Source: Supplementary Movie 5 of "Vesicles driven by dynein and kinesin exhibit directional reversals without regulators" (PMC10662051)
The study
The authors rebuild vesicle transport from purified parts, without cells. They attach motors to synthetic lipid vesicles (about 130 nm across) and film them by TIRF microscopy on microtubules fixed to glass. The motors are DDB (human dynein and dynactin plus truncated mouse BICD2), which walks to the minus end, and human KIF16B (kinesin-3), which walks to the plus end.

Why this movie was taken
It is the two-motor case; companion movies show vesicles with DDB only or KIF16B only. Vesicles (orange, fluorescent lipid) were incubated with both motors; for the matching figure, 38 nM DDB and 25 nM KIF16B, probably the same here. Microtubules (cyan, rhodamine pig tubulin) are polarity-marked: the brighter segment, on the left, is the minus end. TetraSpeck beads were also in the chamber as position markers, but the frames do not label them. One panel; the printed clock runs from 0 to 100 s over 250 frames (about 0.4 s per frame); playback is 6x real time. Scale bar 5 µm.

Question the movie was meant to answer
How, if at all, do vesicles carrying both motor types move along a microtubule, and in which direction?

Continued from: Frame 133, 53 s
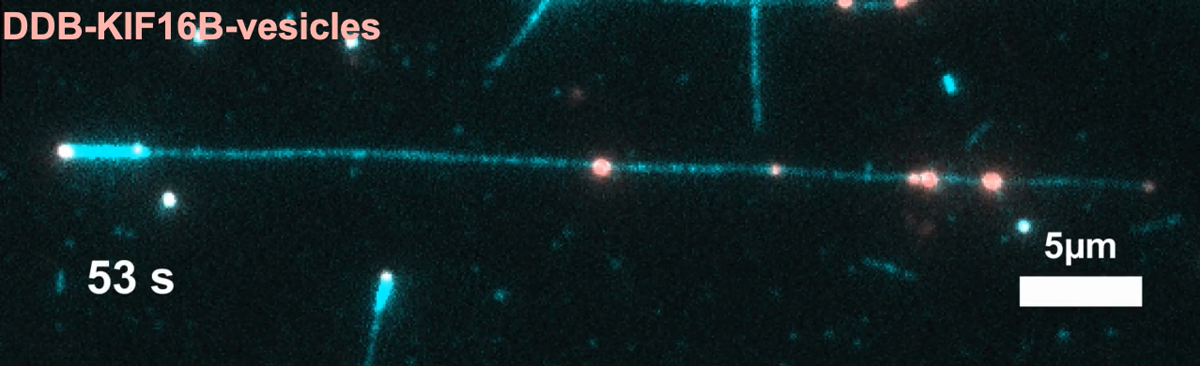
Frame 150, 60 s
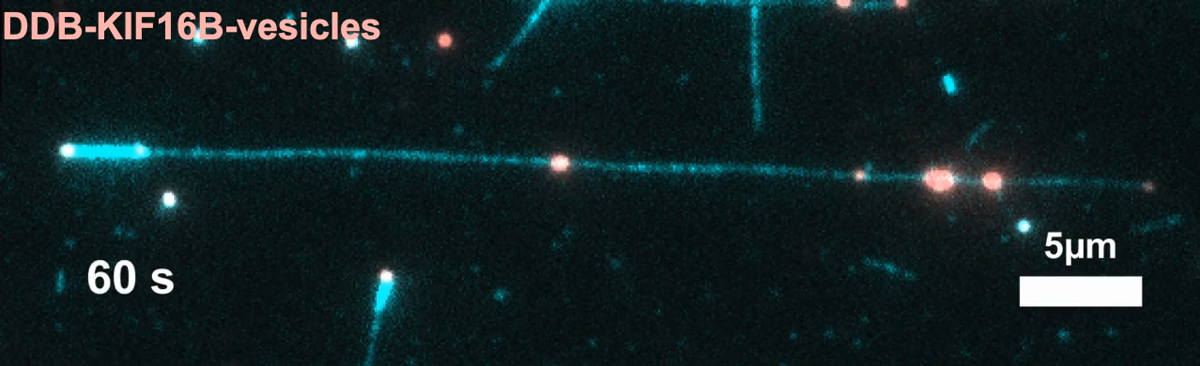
Three vesicles now spend long spells arrested on the lattice, so vesicle motion here is mostly stop-and-go. DDB again moves the reversed vesicle in a burst. The vesicle barely shifts until about 56 s, covers some 1.5 µm minus-ward in little over a second, then stops again. KIF16B briefly letting go and rebinding would fit, but so would DDB alone switching between its stepping and static states, since DDB pauses for seconds even without a kinesin (PMC9545524).

KIF16B carries the small vesicle about 3 µm plus-ward at roughly 0.7 µm/s until near 57 s, then it nearly stops just short of a tubulin fragment touching the track. The fragment could obstruct it, though the former leader already got past this site, so rebound DDB is also plausible.

The former leader gains about 0.5 µm, then stalls some 2 µm short of the fixed vesicle. Its companion is no longer distinct by 54 s. After a blurred vesicle drifts near the track, one appears nearly 2 µm behind the leader just before 58 s, closes in at about 0.9 µm/s and overlaps it by 60 s. A fresh landing followed by a KIF16B run would explain this, which weakens the tether idea without excluding it.

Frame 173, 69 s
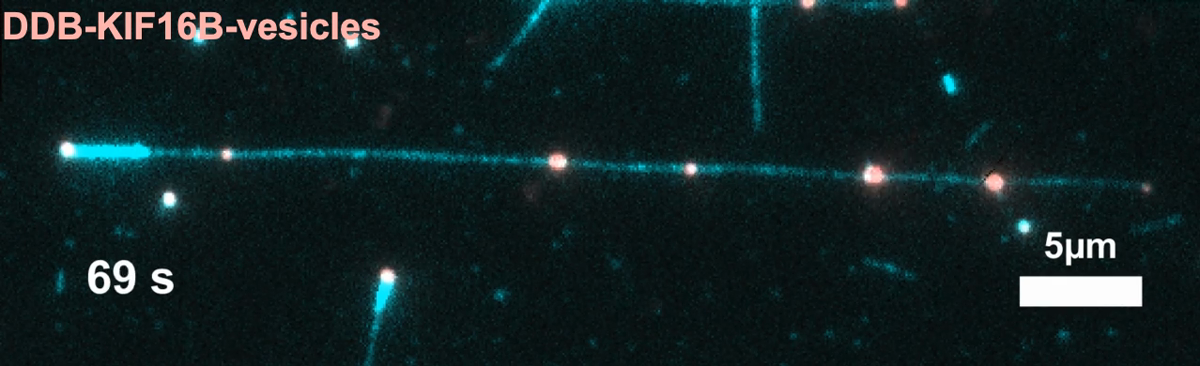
DDB now takes over the former leader, which had made only plus-ward progress until now. KIF16B first brings it about 1 µm closer to the fixed vesicle, where it lingers about 1.1 µm short. Just before 66 s a small vesicle that had landed behind it runs plus-ward at about 0.9 µm/s and joins its spot. The leader then runs some 3.7 µm back, accelerating to about 2 µm/s. A stall again precedes reversal, and the newcomer's arrival may have prompted it or be coincidence.

Earlier, near 61.5 s, the leader's overlapping cluster came apart. One vesicle, probably the previous newcomer, left minus-ward at about 2.7 µm/s and passed the small stalled one without moving it. It slowed after 3 s but had covered nearly 10 µm by 69 s. If it is that newcomer, KIF16B had carried it in, so it too switched. A second spot, on the leader's plus-end side, vanished within a second.

The small vesicle beside the tubulin fragment barely moves; by 69 s the former leader overlaps it. The earlier reversed vesicle stays arrested.

DDB carries the vesicle on the minus-end segment about 1.9 µm toward the tip by 62.5 s; it is then lost, either joining the tip-bound vesicle or detaching. Another lands beyond the segment near 64.5 s and runs about 1.4 µm plus-ward before stopping. The tip-bound vesicles remain.

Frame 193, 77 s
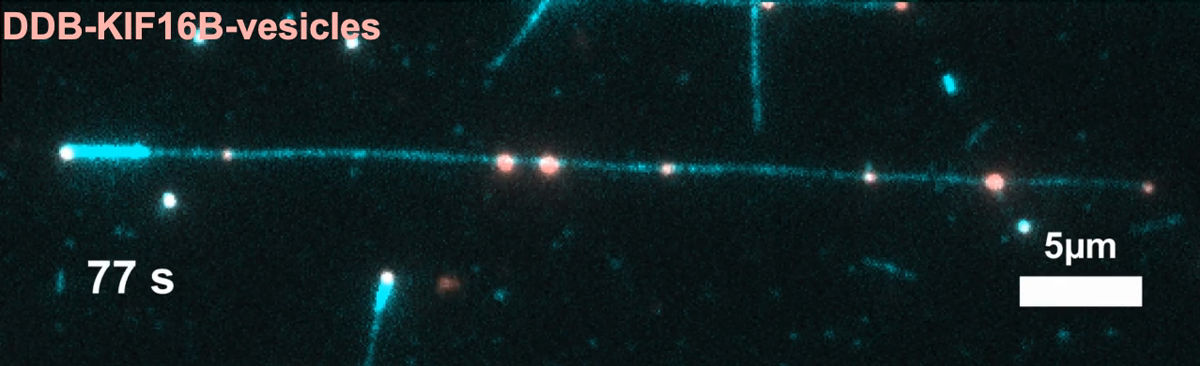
DDB has strong control of the former leader, which makes the fastest long run so far. It travels about 12 µm minus-ward by 74 s, averaging over 2 µm/s and nearing 3 µm/s between stops. So sustained a directional run makes free diffusion unlikely, and KIF16B is probably detached or pulling very little while it moves. The run is not unbroken: the leader halts for nearly 1 s near 71.5 s on open lattice, over 2 µm short of the next vesicle, so no cargo blocked it there.

The small vesicle beside the tubulin fragment reappears as the leader leaves and stays put. The earlier minus-ward runner moves about 0.9 µm, then stalls, and the leader passes it near 73 s without slowing or dislodging it. The leader stops again about 1.2 µm short of the arrested, earlier reversed vesicle, its old partner, then joins it. They overlap at 75 to 76 s, and by 77 s one vesicle lies about 1.8 µm farther minus-ward while another remains at the meeting site. The leader probably passed, but it could have stopped while its partner restarted.

Meanwhile a faint vesicle appears beyond the fixed one, moves about 3.5 µm plus-ward in bursts, probably on KIF16B, and reaches the tip spot by 77 s. The tip spot brightens by about half, so cargo can accumulate there.

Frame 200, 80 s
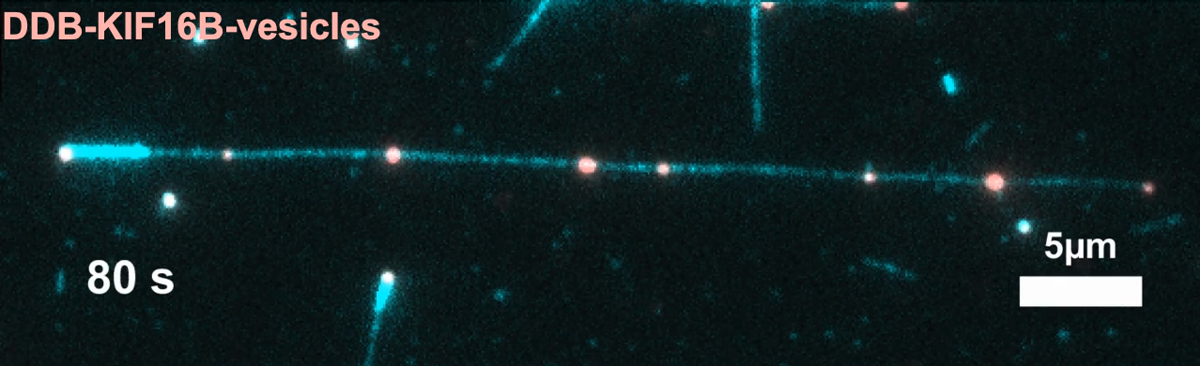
KIF16B now takes over a vesicle that DDB last moved, giving the clearest minus-to-plus reversal so far. Of the two bright vesicles that met, the one at the meeting site shifts about 0.4 µm minus-ward, then turns within a frame or two and runs about 1.9 µm plus-ward at roughly 0.8 µm/s. DDB has probably let go while KIF16B stayed bound or rebound. If the former leader passed, this is its old partner, which has then been driven plus, minus and plus again. If they swapped roles instead, it is the leader reversing, and either way the vesicle kept both motor types usable.

DDB drives the other about 4.6 µm minus-ward at around 1.6 µm/s, with a brief slowing near 78 s. Its speed resembles the leader's earlier run, which favours passing. Their gap grows from 1.8 to nearly 8 µm, so they did not fuse.

The stalled runner ahead of the reversed vesicle settles after a 0.2 µm minus-ward shift, and the remaining track-bound vesicles hold still.

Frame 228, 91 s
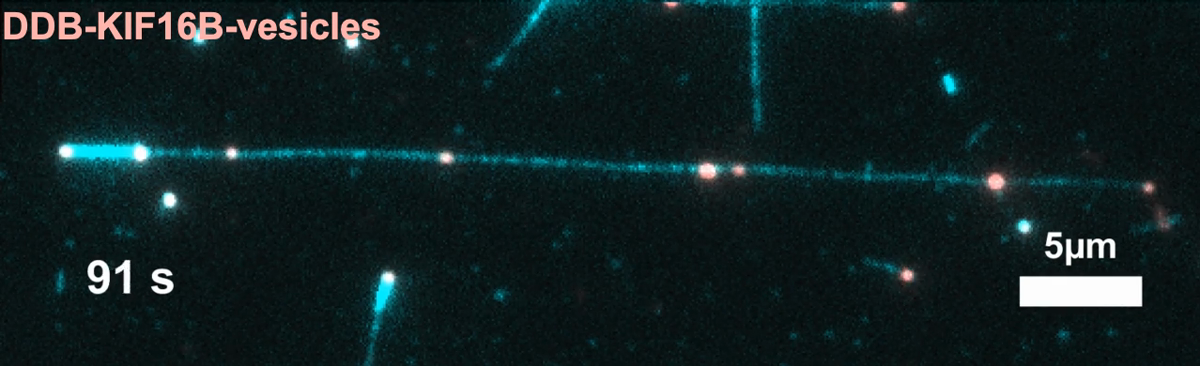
The motors change hands on several vesicles at once, and long arrests prove reversible. DDB takes over the small vesicle beside the tubulin fragment, which KIF16B brought there before a stall of about 25 s. It moves about 5.4 µm minus-ward in two bursts from about 83 s, with a 4 s pause between them, so it was not stuck.

KIF16B carries the bright reversed vesicle about 5 µm plus-ward at 0.7 µm/s, past the stalled runner. That runner restarts minus-ward as they meet near 84 s, covering about 9 µm while accelerating to 1.4 µm/s. Contact may have jarred it loose, or KIF16B may have let go by chance. The bright vesicle stalls from 87 s on clear lattice, then slips back about 0.3 µm, as expected if DDB has re-engaged.

DDB drives the lead runner at about 1.7 µm/s until it meets the small parked vesicle near 83.5 s. There it stops for nearly 3 s, then pulls away minus-ward at over 1 µm/s, leaving the parked vesicle in place, and stops at the minus-end segment's edge. Obstruction could explain the first stop; re-engaged KIF16B or static DDB could explain either.

At the plus tip, the spot splits into two about 0.4 µm apart for some 2 s before closing up, so the vesicles gathered there have not fused.

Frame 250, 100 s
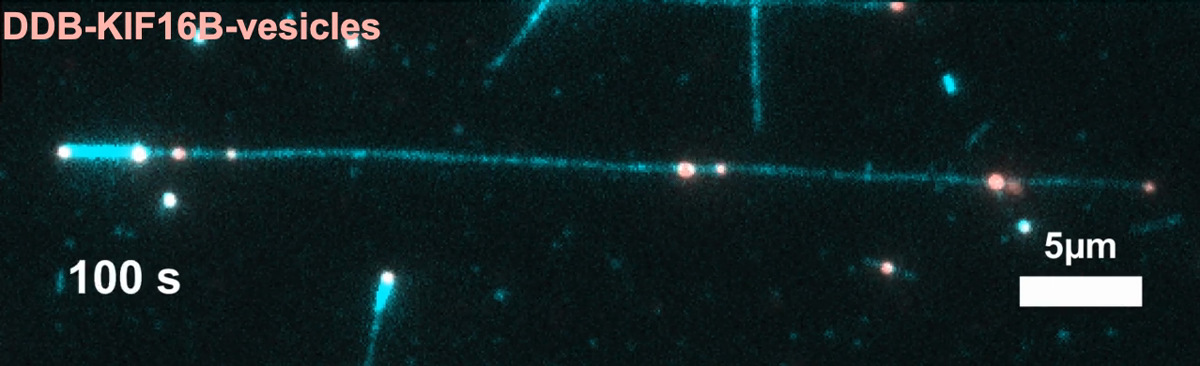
DDB keeps firm control of the restarted runner, carrying it another 11 µm minus-ward at about 1.25 µm/s without reversing. It slows to roughly 0.7 µm/s around the small stationary vesicle from 97 to 98.5 s, then re-accelerates, leaving that vesicle in place. The lead runner stopped at this same spot, so something local may hinder DDB here. The slowing begins about 1 µm before the two vesicles meet, however, too far for 130 nm vesicles to touch, so a rough patch of lattice or chance braking by its own motors remains as likely as the parked cargo.

The bright reversed vesicle and the small one behind it creep 0.7 to 0.9 µm minus-ward at about 0.1 µm/s, the bright one first. DDB is probably only just outpulling engaged KIF16B. On a short fragment off the track, a vesicle moves about 1.3 µm, then partly back, suggesting another switch.

The lead runner stays arrested at the segment's edge, and the tip-bound and fixed vesicles hold. Over 100 s, vesicles in this two-motor preparation ran both ways, paused, crept and reversed, with neither team winning overall.

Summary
KIF16B and DDB share each vesicle's fluid membrane and walk toward opposite microtubule ends, so cargo direction depends on which team is engaged and pulling harder. From the first seconds, vesicles on one track moved both ways: KIF16B carried a bright pair plus-ward at about 0.6 µm/s while, from 4 s, DDB carried another minus-ward at roughly 0.8 to 1.5 µm/s. Oppositely moving vesicles passed near 8 to 17 s without joining. By 33 s each team had delivered a vesicle to an end of the track, where it stayed.

Control then changed hands. One pair member stalled at 38 s and ran minus-ward from about 42 s; the other turned at 66 s and averaged over 2 µm/s. A bright vesicle turned plus-ward at 77 to 80 s, and a small one left a 25 s stall minus-ward at 83 s. At 100 s some vesicles were running or creeping and others were arrested. Motor binding and release probably drive these switches, but the motors were not visible.

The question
The movie largely answers the question. Vesicles in the two-motor mixture move in both directions, often in long runs, with pauses, slow creeping and occasional reversals, and neither team wins overall. Opposite runs on one lattice are clear from 6 to 17 s, and reversals at 38 to 46, 66 to 69, 77 to 80 and 83 to 91 s. The companion movies support this: DDB-only vesicles run almost entirely minus-ward and KIF16B-only vesicles plus-ward, so sustained reversal needs both motors. Reversing vesicles therefore almost certainly carried both; one-way vesicles may not have. Pauses are weaker evidence. Single-motor vesicles also stop for several seconds, though the 20 to 25 s arrests here are longer than any I measured there. Identities are uncertain after overlaps, especially at 77 s, and one track without motor labels cannot show motor numbers or directional bias.

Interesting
First, vesicles that reached either tip stayed there, the first two for over 60 s. A later arrival joined the plus-end spot at 77 s, but the spot split briefly into two near 85 to 87 s, so they had not fused. I am confident of the arrest but not its cause; labelled motors, or washing in high salt or excess ATP, could separate motor retention from sticking to glass.

Second, vesicles usually passed each other without fusing, yet one minus-end runner stopped for nearly 3 s at a parked vesicle (from about 83.5 s) and another slowed there near 98 s. The second slowed about 1 µm early, so a lattice defect is as likely as obstruction. Confidence is low; parked beads, or more tracked encounters, would test it.

Third, speeds ranged from 0.1 to about 3 µm/s, and stalls preceded several reversals. Creeping may mean both teams are engaged, and fast runs that KIF16B is detached. Stalls may be balanced pulling or a static DDB, which kinesin could not pull free in DDB-kinesin pairs (PMC9545524). A companion movie shows a two-motor vesicle elongating along its track while paused, which favours opposed pulling there. I found no such stretching in the isolated arrested vesicles here, though bright spots may hide it. Optical trapping, two-colour motors, or an ATPase-dead KIF16B could test it.

